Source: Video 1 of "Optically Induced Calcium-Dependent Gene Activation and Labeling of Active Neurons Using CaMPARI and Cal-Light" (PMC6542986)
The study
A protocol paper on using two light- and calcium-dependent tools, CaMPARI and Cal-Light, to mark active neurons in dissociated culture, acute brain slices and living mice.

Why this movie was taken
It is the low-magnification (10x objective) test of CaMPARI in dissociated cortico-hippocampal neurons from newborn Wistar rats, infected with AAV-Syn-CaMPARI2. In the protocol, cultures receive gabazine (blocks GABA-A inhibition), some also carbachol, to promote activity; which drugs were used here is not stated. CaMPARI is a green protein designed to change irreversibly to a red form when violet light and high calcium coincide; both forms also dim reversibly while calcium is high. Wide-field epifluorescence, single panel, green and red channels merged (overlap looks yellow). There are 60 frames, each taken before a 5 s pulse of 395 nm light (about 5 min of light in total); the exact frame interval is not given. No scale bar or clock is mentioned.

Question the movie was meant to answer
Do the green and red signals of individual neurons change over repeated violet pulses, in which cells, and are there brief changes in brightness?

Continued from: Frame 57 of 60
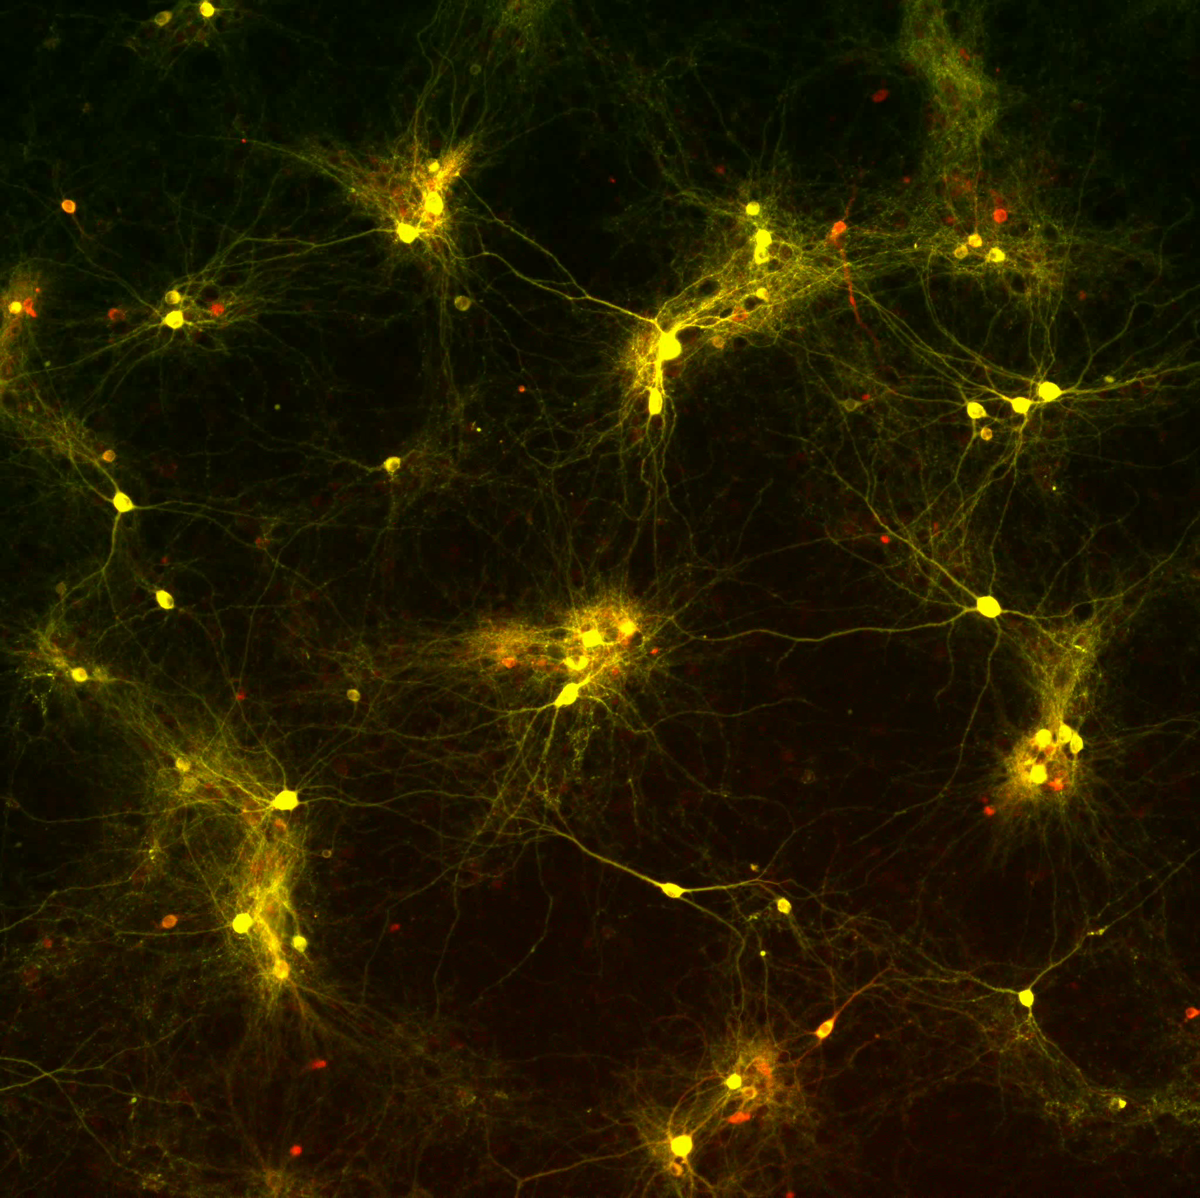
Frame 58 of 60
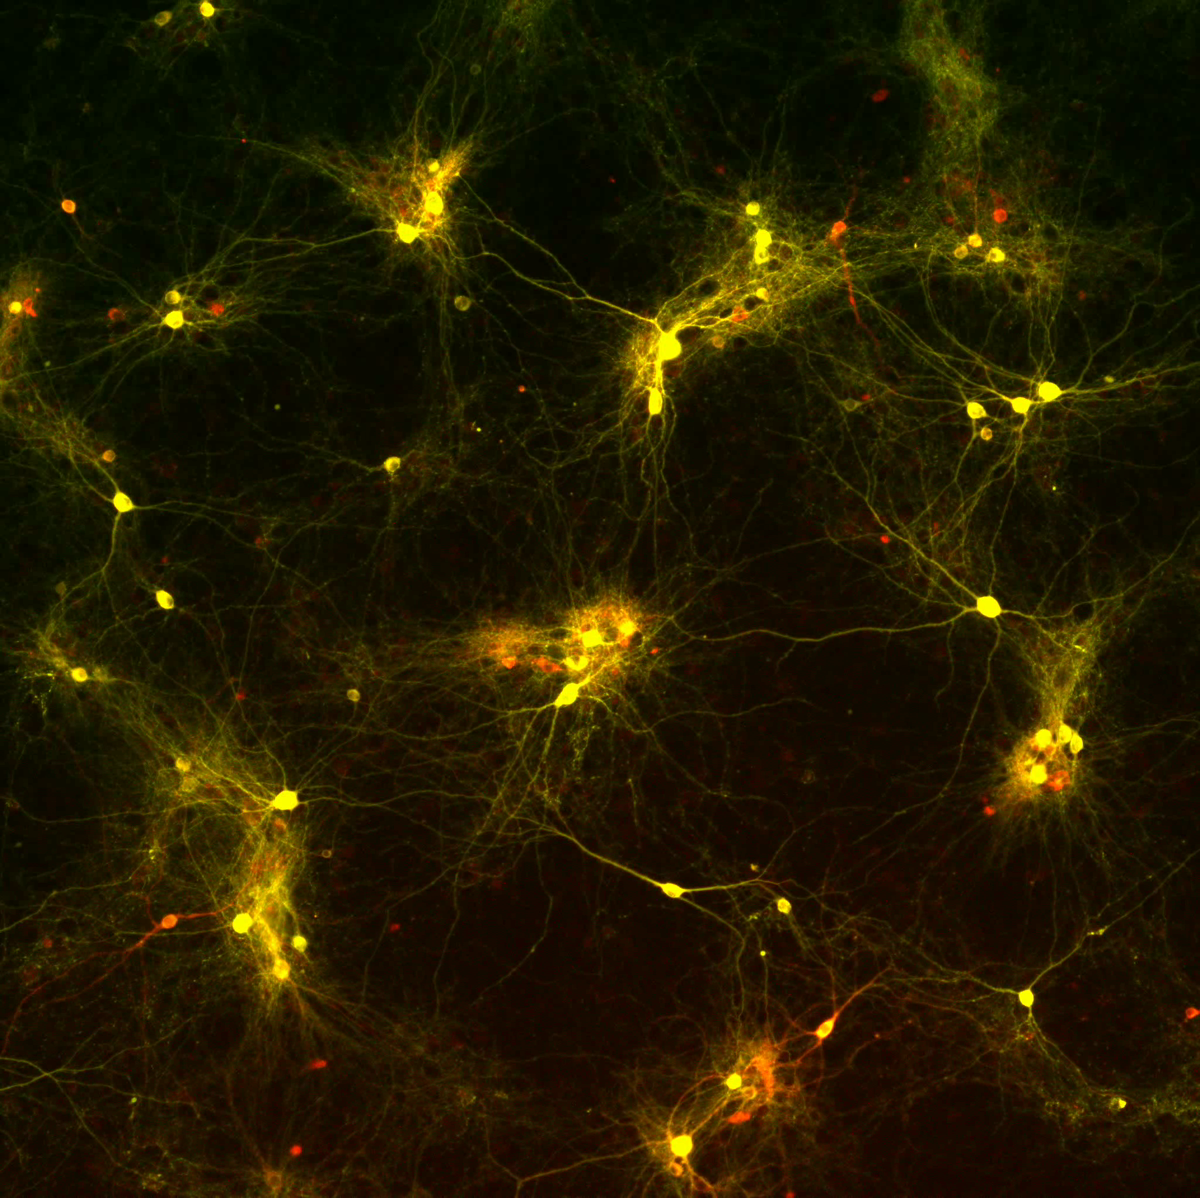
The co-active neurons are clearing the calcium from their latest shared episode, so their sensor brightens again. Within one interval the lowest clump and spindle-shaped cell regain about four fifths of the signal they lost, and converted somata reappear in the central and right-hand clumps. Return of the same cells and processes confirms that the dimming at frame 57 was reversible calcium binding, not loss of protein or rupture. Membrane pumps, sodium-calcium exchange and uptake into the endoplasmic reticulum probably lower calcium once firing stops.

Recovery is uneven. The lower-left neuron's long dendrites are visible again but have regained only about half of their lost converted signal, and its soma less than half of its unconverted signal. The soma in the right-hand clump is at a similar stage. Both were also slow after earlier episodes, and since the sensor releases calcium within about a second (PMC6202339), their calcium has probably stayed high longer, through slower clearance, longer firing or a further burst. Thin dendrites recovering ahead of the soma fit their larger surface for the calcium they hold.

Neighbouring neurons stay steady. The recovering cells are strongly converted, but dimming and recovery alone cannot show how much this episode added.

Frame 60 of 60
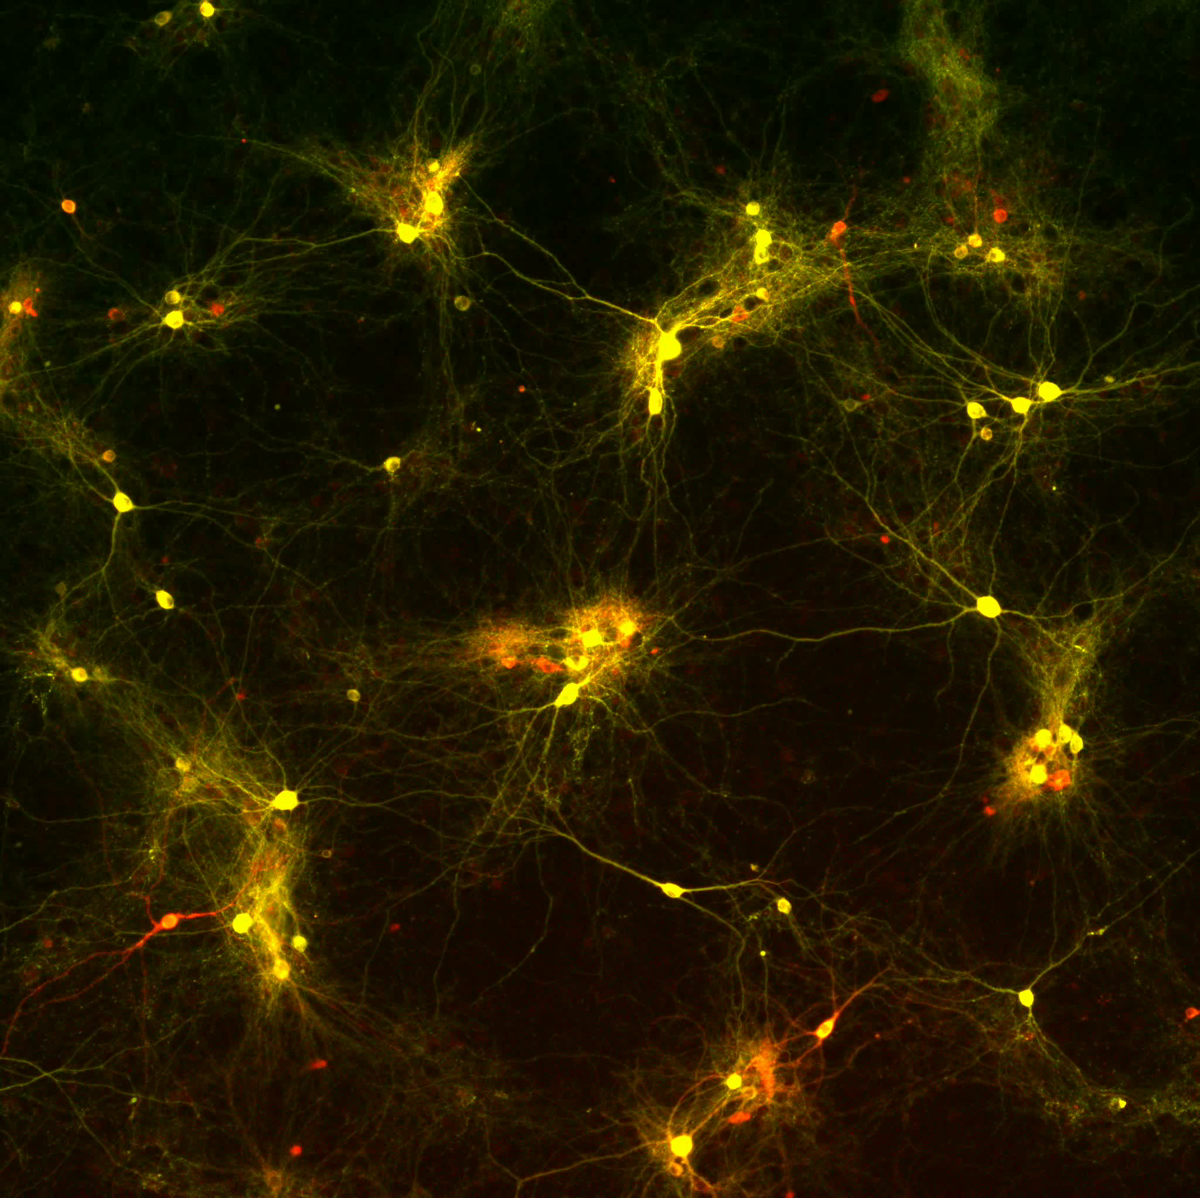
The slower members of the co-active group finish clearing their calcium. The central and lowest clumps and the spindle-shaped cell change little after frame 58. The right-hand clump soma is essentially back by frame 59, while the lower-left neuron's dendrites brighten at frame 59 and again slightly by frame 60, when finer branches reappear. Its soma is the last to settle. The delay has followed each group episode in these two cells, so prolonged calcium is a repeatable feature of them, whether through slow clearance or longer firing.

The lower-left dendrites return to the converted CaMPARI2 level they had before the episode, not clearly above it, so most of their convertible sensor may already be used. The soma leans clearly toward the converted form and ends with less unconverted signal than at frame 56, so the last episode probably added product, unless some calcium remains bound.

After 59 pulses, roughly 295 s of violet light, neurons that never visibly dimmed have also drifted, gaining about a third in converted signal and losing about a tenth of the unconverted. The movie thus shows strong, stepwise conversion in neurons that repeatedly dim and recover, above a slow general conversion, as calcium-gated labelling predicts; without electrical recording or a blocked-activity control, spiking remains inferred.

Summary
These cultured neurons carry CaMPARI2, which calcium dims reversibly and which violet light with calcium converts permanently. The first pulse brightened nearly all neurons by about an eighth in both channels, probably by photoswitching. Through frame 10 (45 s of violet light) converted signal then crept up by about 5% with no loss of the unconverted form. At frame 14 (65 s) a subset spread across separate clumps dimmed together: the spindle-shaped neuron, lowest clump, solitary lower-left neuron, central and right-hand clump somata and a small cell at the right margin. All recovered by frames 15–17 with more converted signal. Much the same subset dimmed at frames 26, 29 and 57 (280 s), and parts of it at 36 and 42, when an upper-left soma joined strongly. The marginal cell dimmed alone at 31 and 47, and the lower-left neuron alone at 52–53. Recurrent bursting probably drove this, although spikes were not recorded.

Neurons that never visibly dimmed also drifted: converted signal rose by about a third after frame 2 and unconverted signal fell by about a tenth. Slow conversion at resting calcium is likely; unseen activity may add to it. Bleaching of the unconverted form cannot alone explain the rise.

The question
Yes, individual neurons change. Lasting shifts toward converted CaMPARI2 are strongest in the lower-left neuron, the spindle-shaped cell's neurites, parts of the lowest and central clumps, a right-hand clump soma, the upper-left soma and the marginal cell. Unconverted signal falls in the same cells, most clearly in the lower-left soma; the brightest somata are saturated and cannot be judged. In unsaturated patches that dim, the converted-to-unconverted ratio about doubles, against a rise of nearly a half where no dimming is seen. Brief changes are clear: both forms dim at frames 14, 26, 29, 36, 42 and 57, plus the solo episodes, and recover over one to three frames. At most about 9% of the measurable network area dims in any episode, while neighbours stay steady. Without electrical recording, a blocked-activity control or a known frame interval, the link to spiking and the duration of each episode remain inferred.

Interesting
First, somata in separate clumps dim together repeatedly, yet most of the network does not. In cortical cultures with GABA-A receptors blocked, synchronous events tend to involve almost every cell (PMC3795681), so this partial recruitment is notable; remaining inhibition, sparse wiring or small undetected calcium rises could explain it. I am sure of the co-activity, less so of the wiring. Faster imaging with receptor blockers, plus paired recordings, would test it.

Second, the lower-left neuron and the right-hand clump soma recover later than the spindle-shaped cell and lowest clump after every group episode. The lower-left dendrites also recover ahead of their soma, and led it in the solo episode at frames 52–53. The timing is measured; whether it reflects slow clearance, longer firing or dendritic input is not. Patch recording with faster calcium imaging would separate these.

Third, cells can leave the group rhythm: the marginal cell and lower-left neuron dim alone, and the upper-left soma converts in one large step after its deep dimming at frame 42. By contrast, a compact cell beside the upper central clump converts gradually with no deep dimming, so brief calcium rises between images, or raised resting calcium, may also write the record. Confidence in that last point is low; continuous calcium imaging between pulses would test it.

